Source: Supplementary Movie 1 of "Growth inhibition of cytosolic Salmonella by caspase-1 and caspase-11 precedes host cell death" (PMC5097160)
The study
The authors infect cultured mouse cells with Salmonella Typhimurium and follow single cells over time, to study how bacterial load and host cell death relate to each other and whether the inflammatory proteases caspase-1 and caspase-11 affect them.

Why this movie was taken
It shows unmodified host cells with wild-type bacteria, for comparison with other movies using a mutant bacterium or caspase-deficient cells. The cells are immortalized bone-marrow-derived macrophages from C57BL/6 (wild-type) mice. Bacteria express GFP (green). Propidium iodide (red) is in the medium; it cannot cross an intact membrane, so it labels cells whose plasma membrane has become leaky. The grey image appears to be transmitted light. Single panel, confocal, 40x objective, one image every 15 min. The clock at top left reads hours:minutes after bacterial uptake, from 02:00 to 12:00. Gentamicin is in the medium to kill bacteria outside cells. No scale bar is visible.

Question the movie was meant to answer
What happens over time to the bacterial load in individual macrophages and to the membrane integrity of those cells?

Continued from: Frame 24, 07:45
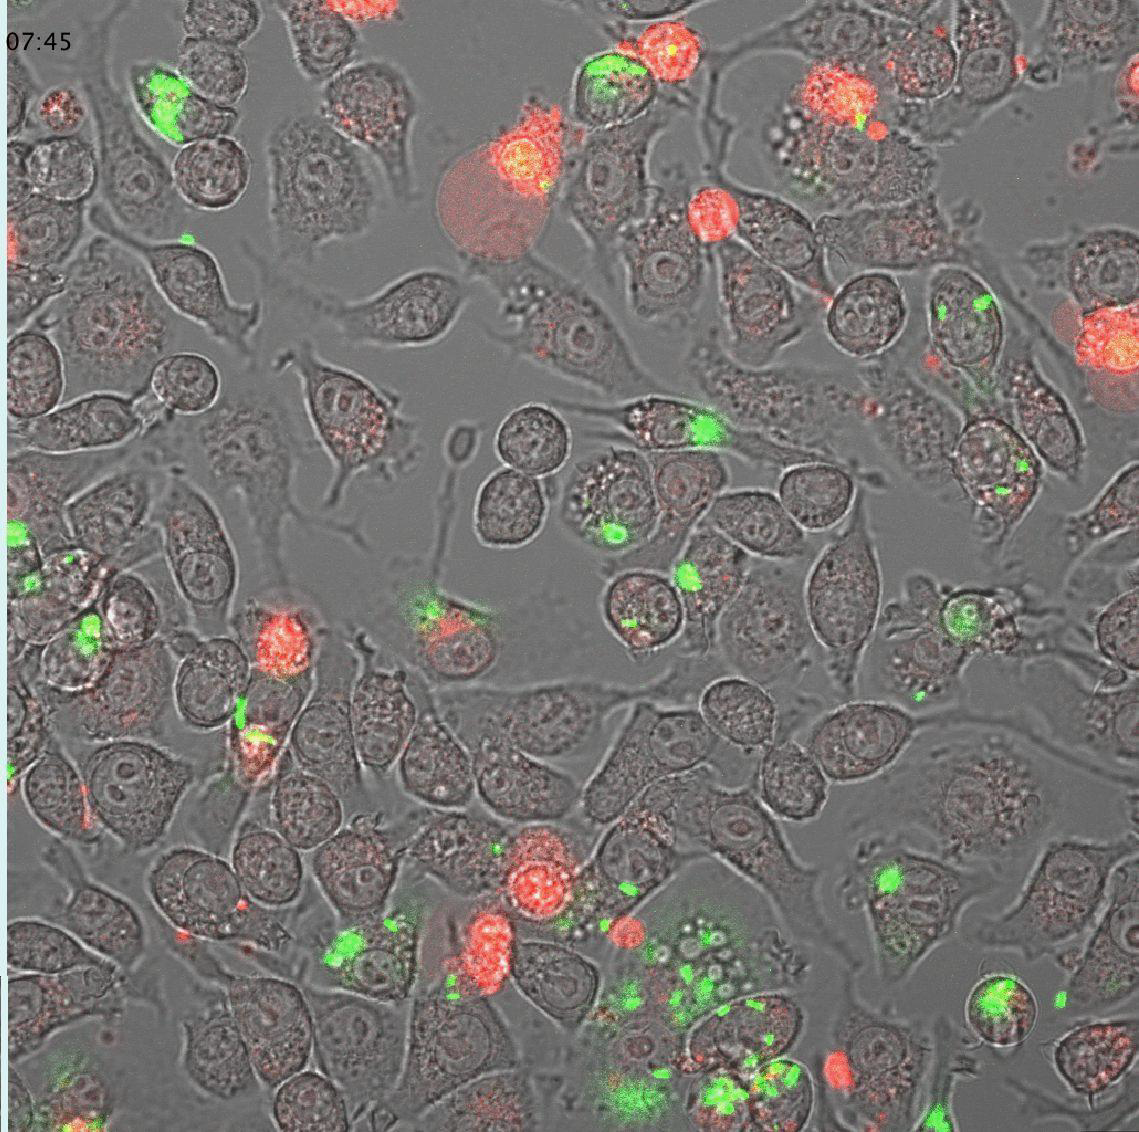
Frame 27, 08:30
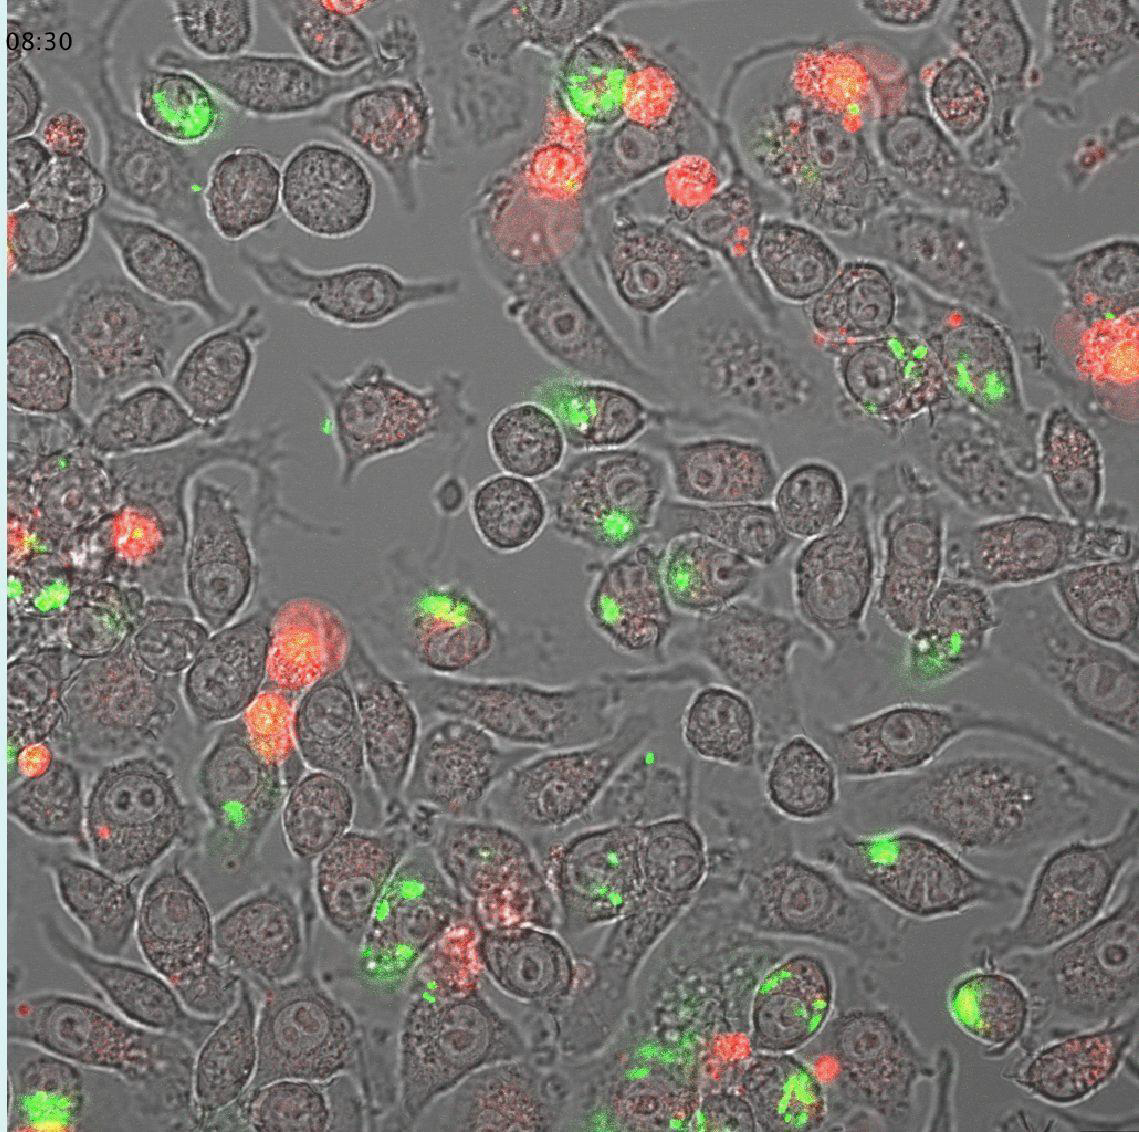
Heavily infected macrophages continue to hold their membranes closed while their Salmonella probably keep multiplying. The cell beside a corpse near the top now carries many GFP spots around its nucleus, and two infected neighbours at the right hold several rods or patches; all exclude propidium. The vacuolated cell's GFP flares and fades with focus, so its load is uncertain.

Permeable cells keep changing shape. The recently lysed cell in the lower group swells into a dilute balloon by 08:00, consistent with water entering after dye. A corpse at the left shows a large balloon in some images and none in others, so focus or position explains part of such change. The giant lower balloon, present since 03:00, has gradually faded away by 08:00, as expected if it leaks or bursts. One newly visible labelled body in the left cluster may mark another lysis, but crowding hides its origin.

The corpse that overlapped an infected macrophage at 07:45 is bright and separate by 08:00, so it had not been digested. Two lower corpses dim by 08:30 beside living cells, so clearance remains only possible.

Near the top left, a GFP-negative macrophage rounds up after 08:15, probably entering mitosis.

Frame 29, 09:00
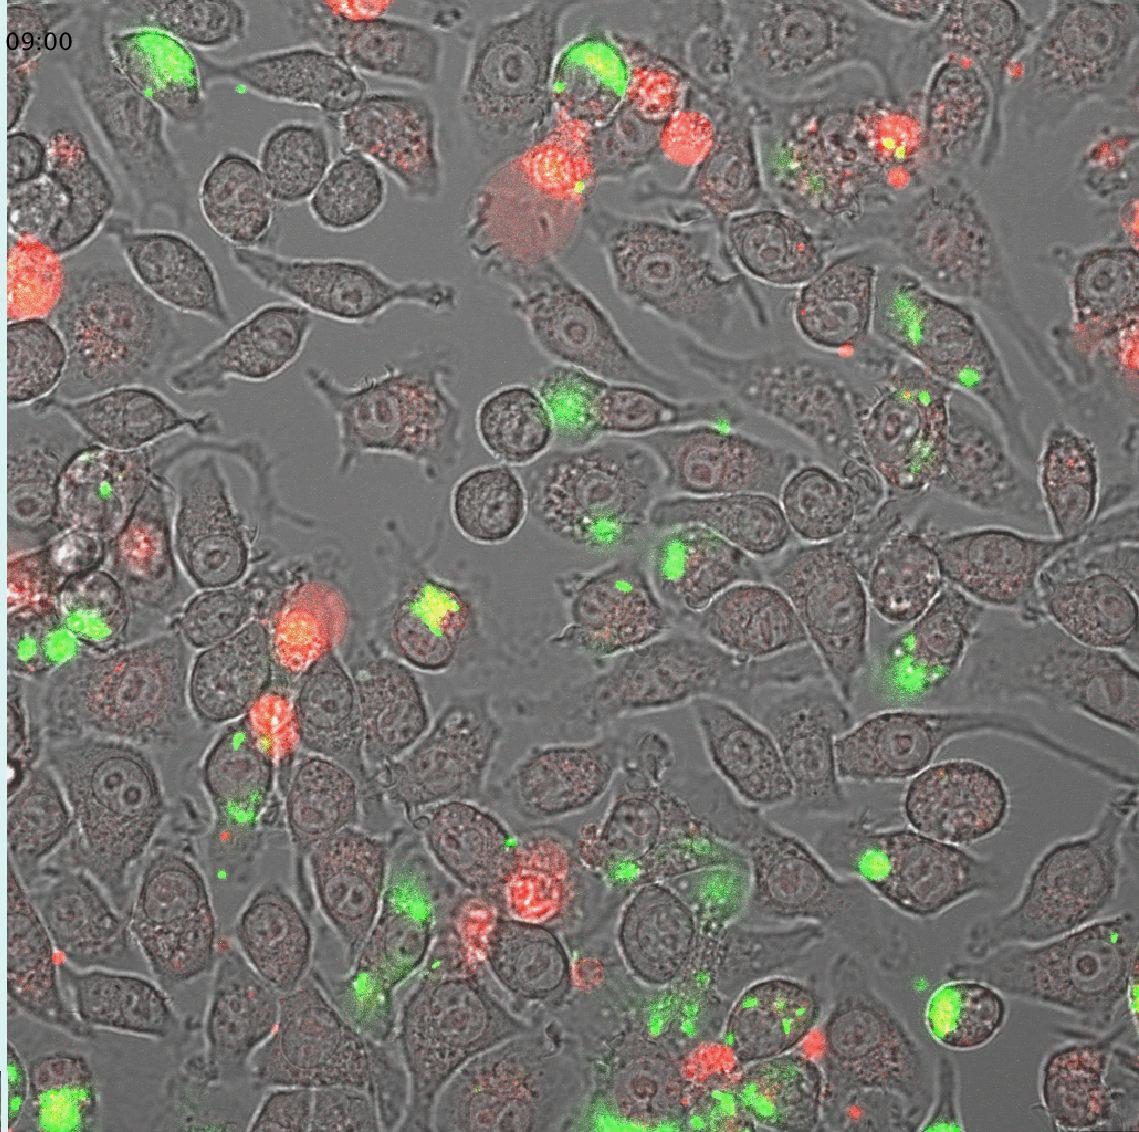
Salmonella probably keep replicating inside macrophages whose membranes stay closed. In the infected cell beside a corpse near the top, bacteria scattered around the nucleus at 08:30 gather into one dense cap by 09:00, and a similar mass now fills much of the infected top-left cell. Packing or focus could add to these increases. Some bacterial masses overlap faint propidium signal, but their hosts' nuclei stay dark, so this is not lysis; engulfed labelled debris or signal overlap is possible. I see no clear new rupture.

Infected cells also keep moving. In the lower group, the vacuolated macrophage stretches into a long arm with diffuse GFP at 08:45. The two infected neighbours at the right press together at 08:45 and separate by 09:00 with their bacteria rearranged; transfer between them cannot be judged.

Cells without visible bacteria keep proliferating. The rounded macrophage near the top left was in mitosis, having split by 08:45, and a flat cell at the lower right rounds up by 09:00, probably entering mitosis.

The two lower corpses that had dimmed show label again, so their dimming was not evidence of clearance.

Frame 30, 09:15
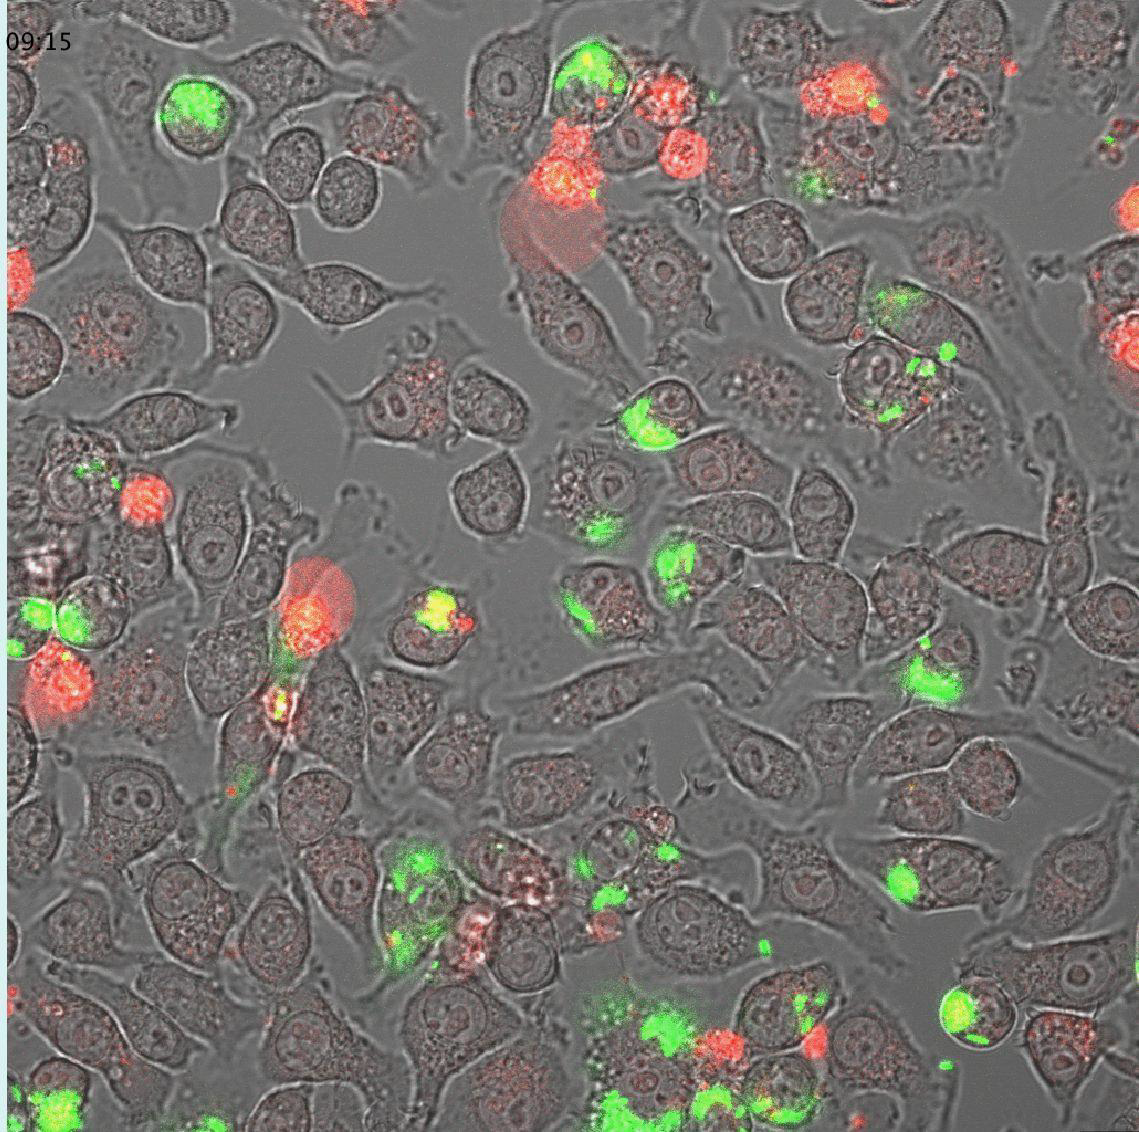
Salmonella-laden macrophages still hold their membranes closed, and no new rupture can be assigned with confidence. A strongly propidium-positive body with a dilute balloon now lies beneath the two GFP-rich cells in the left cluster. It could be a fresh lysis, but the labelled corpse just above has given way to refractile debris, so it may be that corpse displaced. The two neighbouring infected cells still exclude dye.

In the lower group, bacterial masses spread further around a host whose nucleus stays dark, consistent with continued replication, though focus contributes. The heavily infected top-left macrophage has rounded up without propidium entry; this could be mitosis, detachment or an early step toward death.

The flat cell that rounded at the lower right was indeed in mitosis: it is now two daughters without obvious bacteria. Two rounded central cells are also spreading again.

The two lower corpses dim and turn refractile again, and another shrinks between living neighbours. Given their earlier recoveries, displacement remains as plausible as engulfment.

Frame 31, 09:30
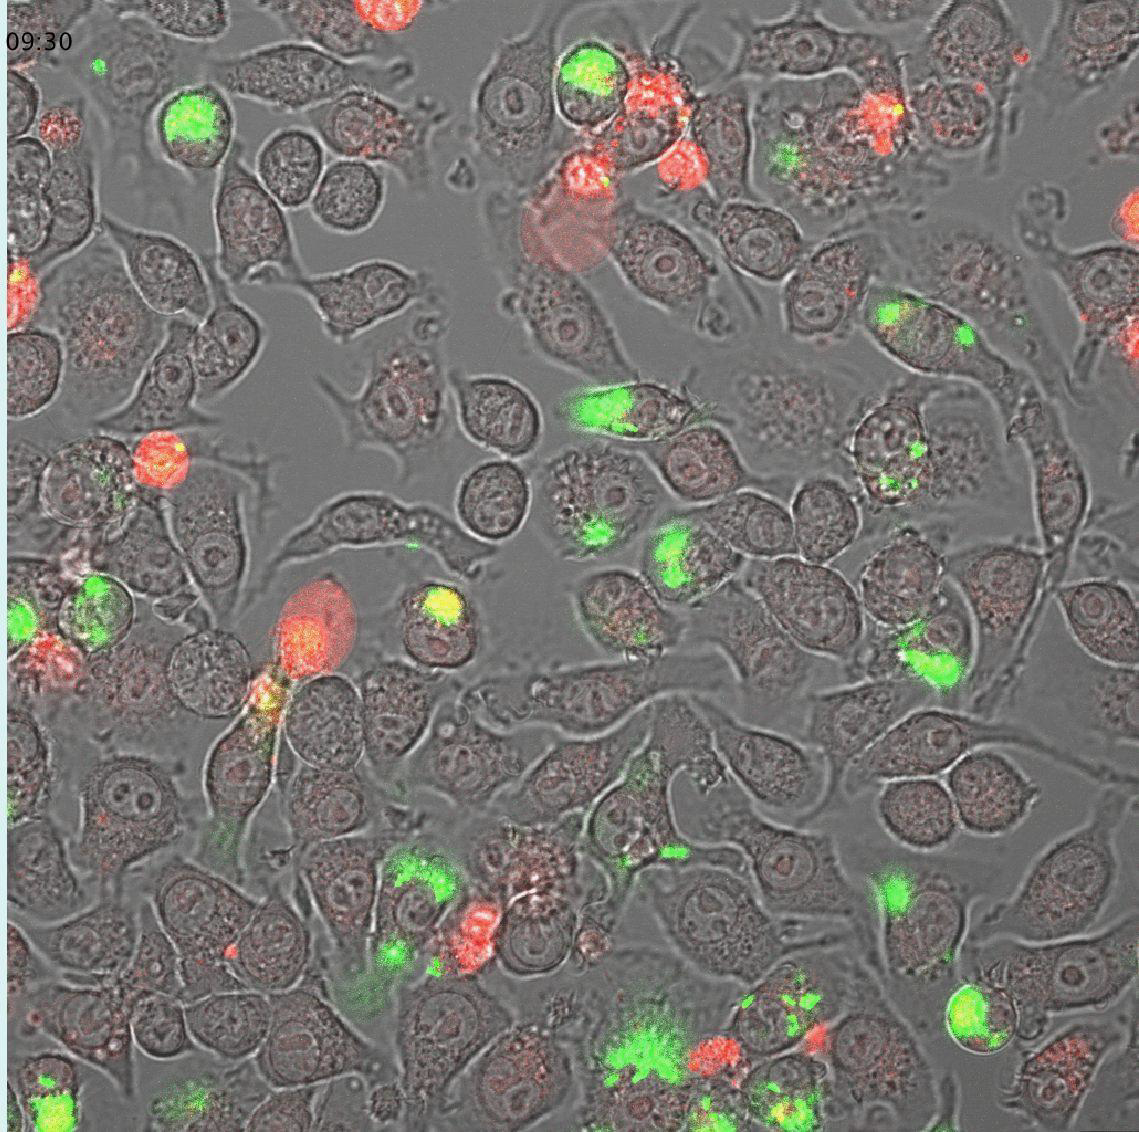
Salmonella-laden macrophages keep excluding propidium, and I see no clear new lysis. The heavily infected top-left cell is still rounded with a dark nucleus and has not divided, so high load has not ruptured it within 15 minutes, and mitosis remains unproven. Infected cells also keep reshaping: one carrying a large bacterial mass near the centre stretches from compact to spindle-shaped. Another, in the lower group, elongates while several GFP patches leave view, more likely through rearrangement or focus than killing.

Beside the ballooned corpse, two macrophages without evident GFP have rounded up and lost clear nuclear outlines, probably entering mitosis, as apparently uninfected cells have done before.

Near the top, the round corpse beside the heavily infected cell is breaking up: compact at 08:45, shrunken at 09:00 and fragmented at 09:15, it is now propidium-labelled granules spread over an adjacent macrophage whose nucleus stays dark. Stepwise fragmentation onto a living cell is better evidence for efferocytosis than dimming alone, though granules lying above the cell would look similar.

The balloon under the two GFP-rich left cells collapses or moves out of view, leaving a smaller, refractile labelled body. One lower corpse is bright again, so dimming elsewhere should not be read as digestion.

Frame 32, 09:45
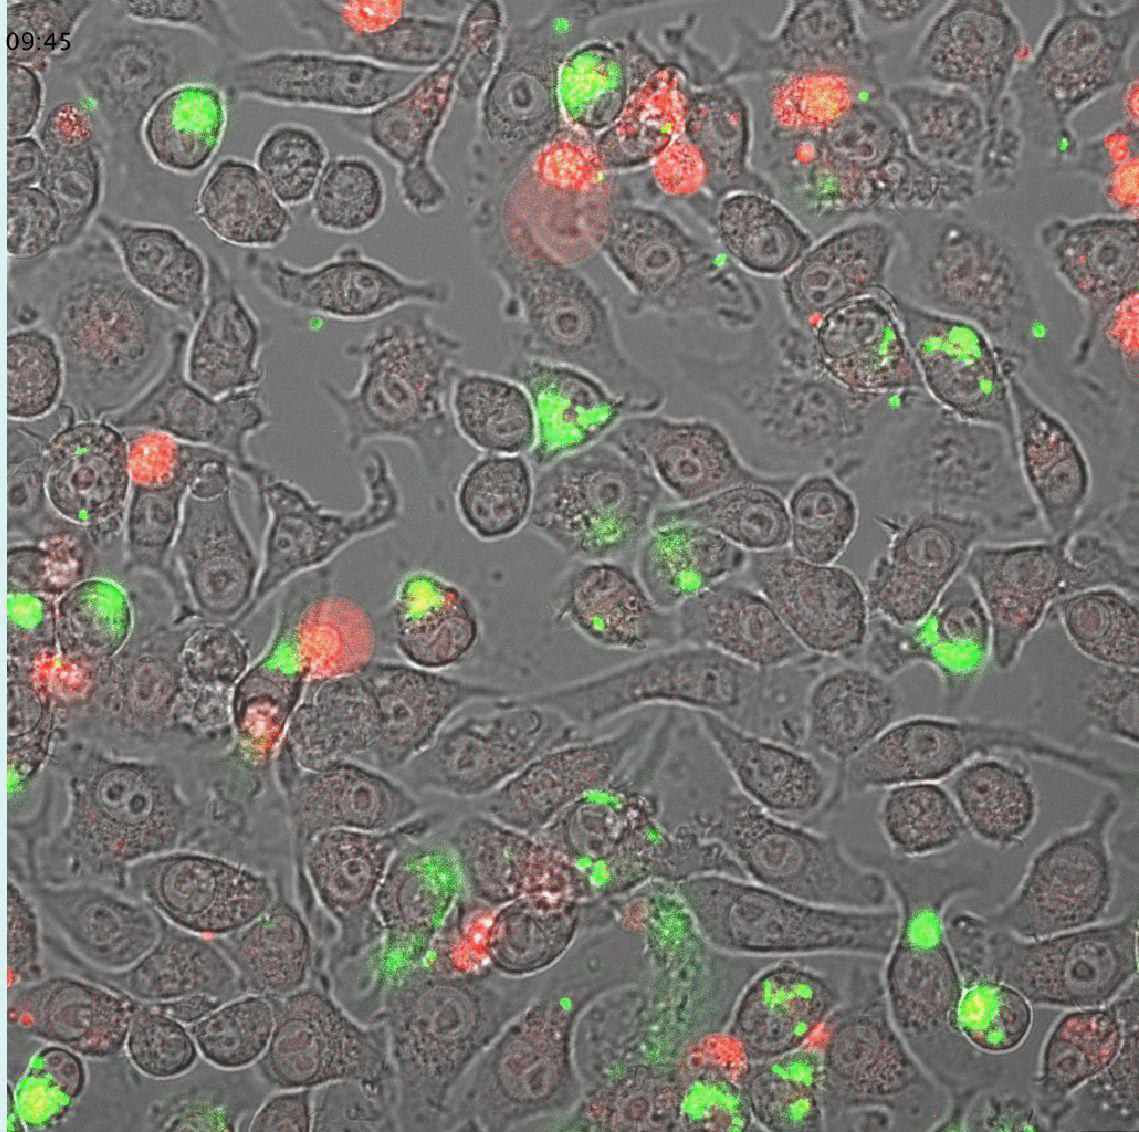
Salmonella are now appearing outside macrophages: isolated GFP spots, rare at 09:30, lie between cells across the field. Their source is not visible, since no newly propidium-bright nucleus marks a ruptured host; unseen lysis, shedding by intact hosts or flow from elsewhere could supply them. In the lower group, a radiating bacterial mass gives way to a long, diffuse streak, but the vacuolated infected cell there made a similar streak at 08:45 and drew it back by 09:15, so a host stretching out of focus explains it better than release. Gentamicin should limit growth outside cells, and GFP does not show that these bacteria are alive.

Other heavily loaded hosts stay closed. The central spindle-shaped cell contracts, its bacteria spreading around a dark nucleus. The top-left cell is still rounded and undivided, which makes mitosis less likely.

Of the two rounded cells beside the ballooned corpse, the left one appears to have split. Propidium-labelled material now overlaps the adjacent infected macrophage, whose bacteria sit mainly at the opposite end, so engulfment is possible but overlap is not excluded.

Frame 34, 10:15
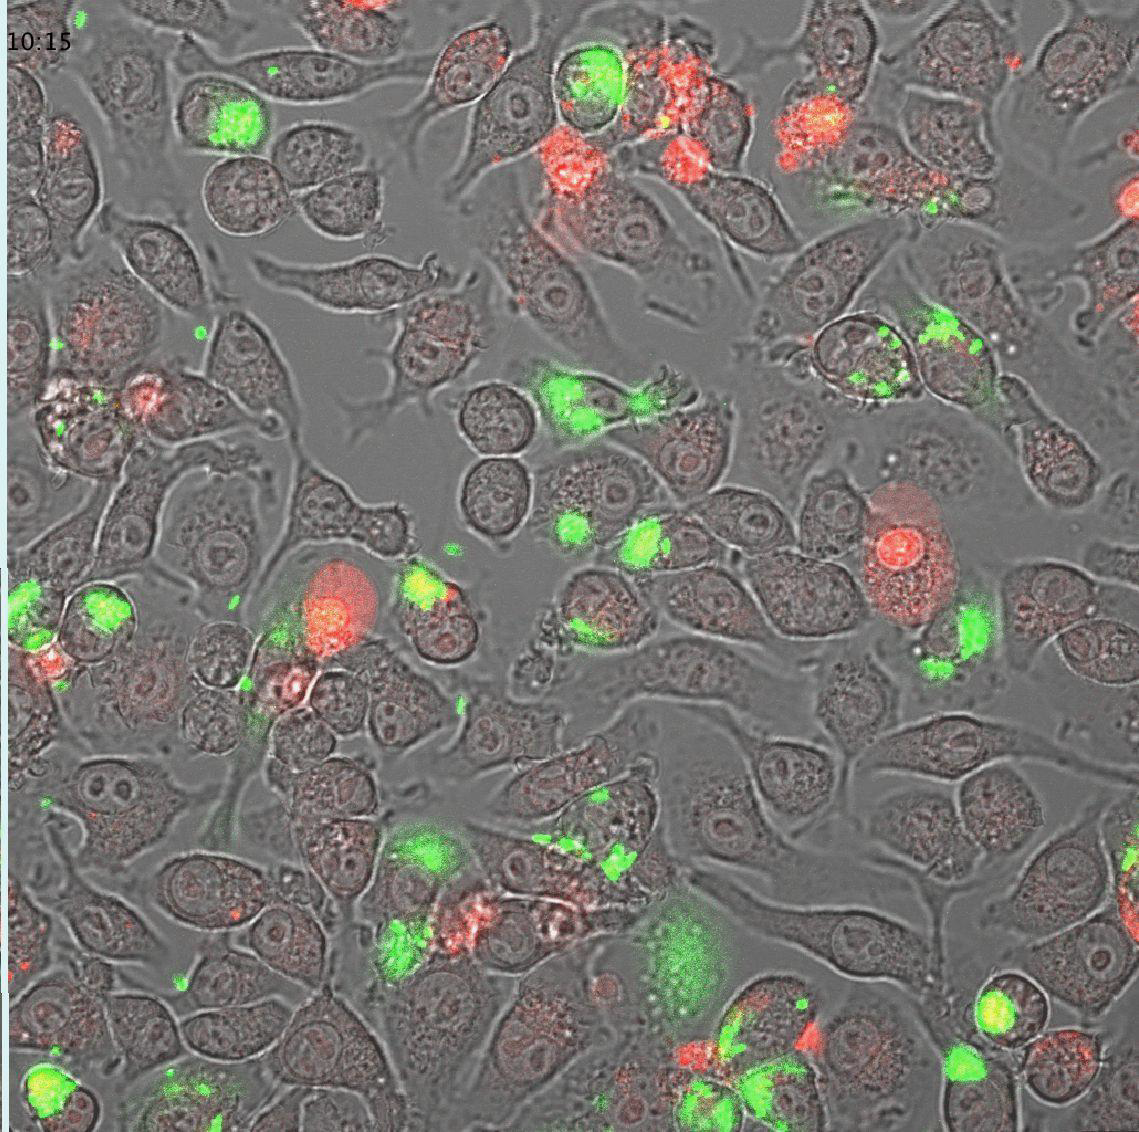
A macrophage with no visible bacteria has lysed while its heavily infected neighbour stayed closed. At the right, the cell still excluded propidium at 10:00; by 10:15 its nucleus is bright, its granular cytoplasm labels and a dilute balloon protrudes. It had been touching that infected neighbour. This fits pyroptosis, without identifying a caspase. Bacteria below detection or out of focus, or a signal from outside the cell, could have triggered it, but visible load again fails to predict rupture.

Other loaded hosts remain viable. The top-left cell spreads again, undivided and propidium-negative, so its rounding was reversible. The central infected cell stretches out again, with GFP at both ends. In the lower group, the diffuse streak has shortened into a speckled patch with pale vacuoles, as expected of a bacteria-filled host retracting out of focus. Isolated GFP spots still shift between frames, consistent with drifting or swimming Salmonella from an unknown source.

The second rounded cell beside the ballooned corpse also appears to have divided by 10:00. The giant upper balloon is smaller and dimmer at 10:15, by partial collapse or a change of focus. Next to it, labelled granules from the broken corpse still lie over a macrophage with a dark nucleus.

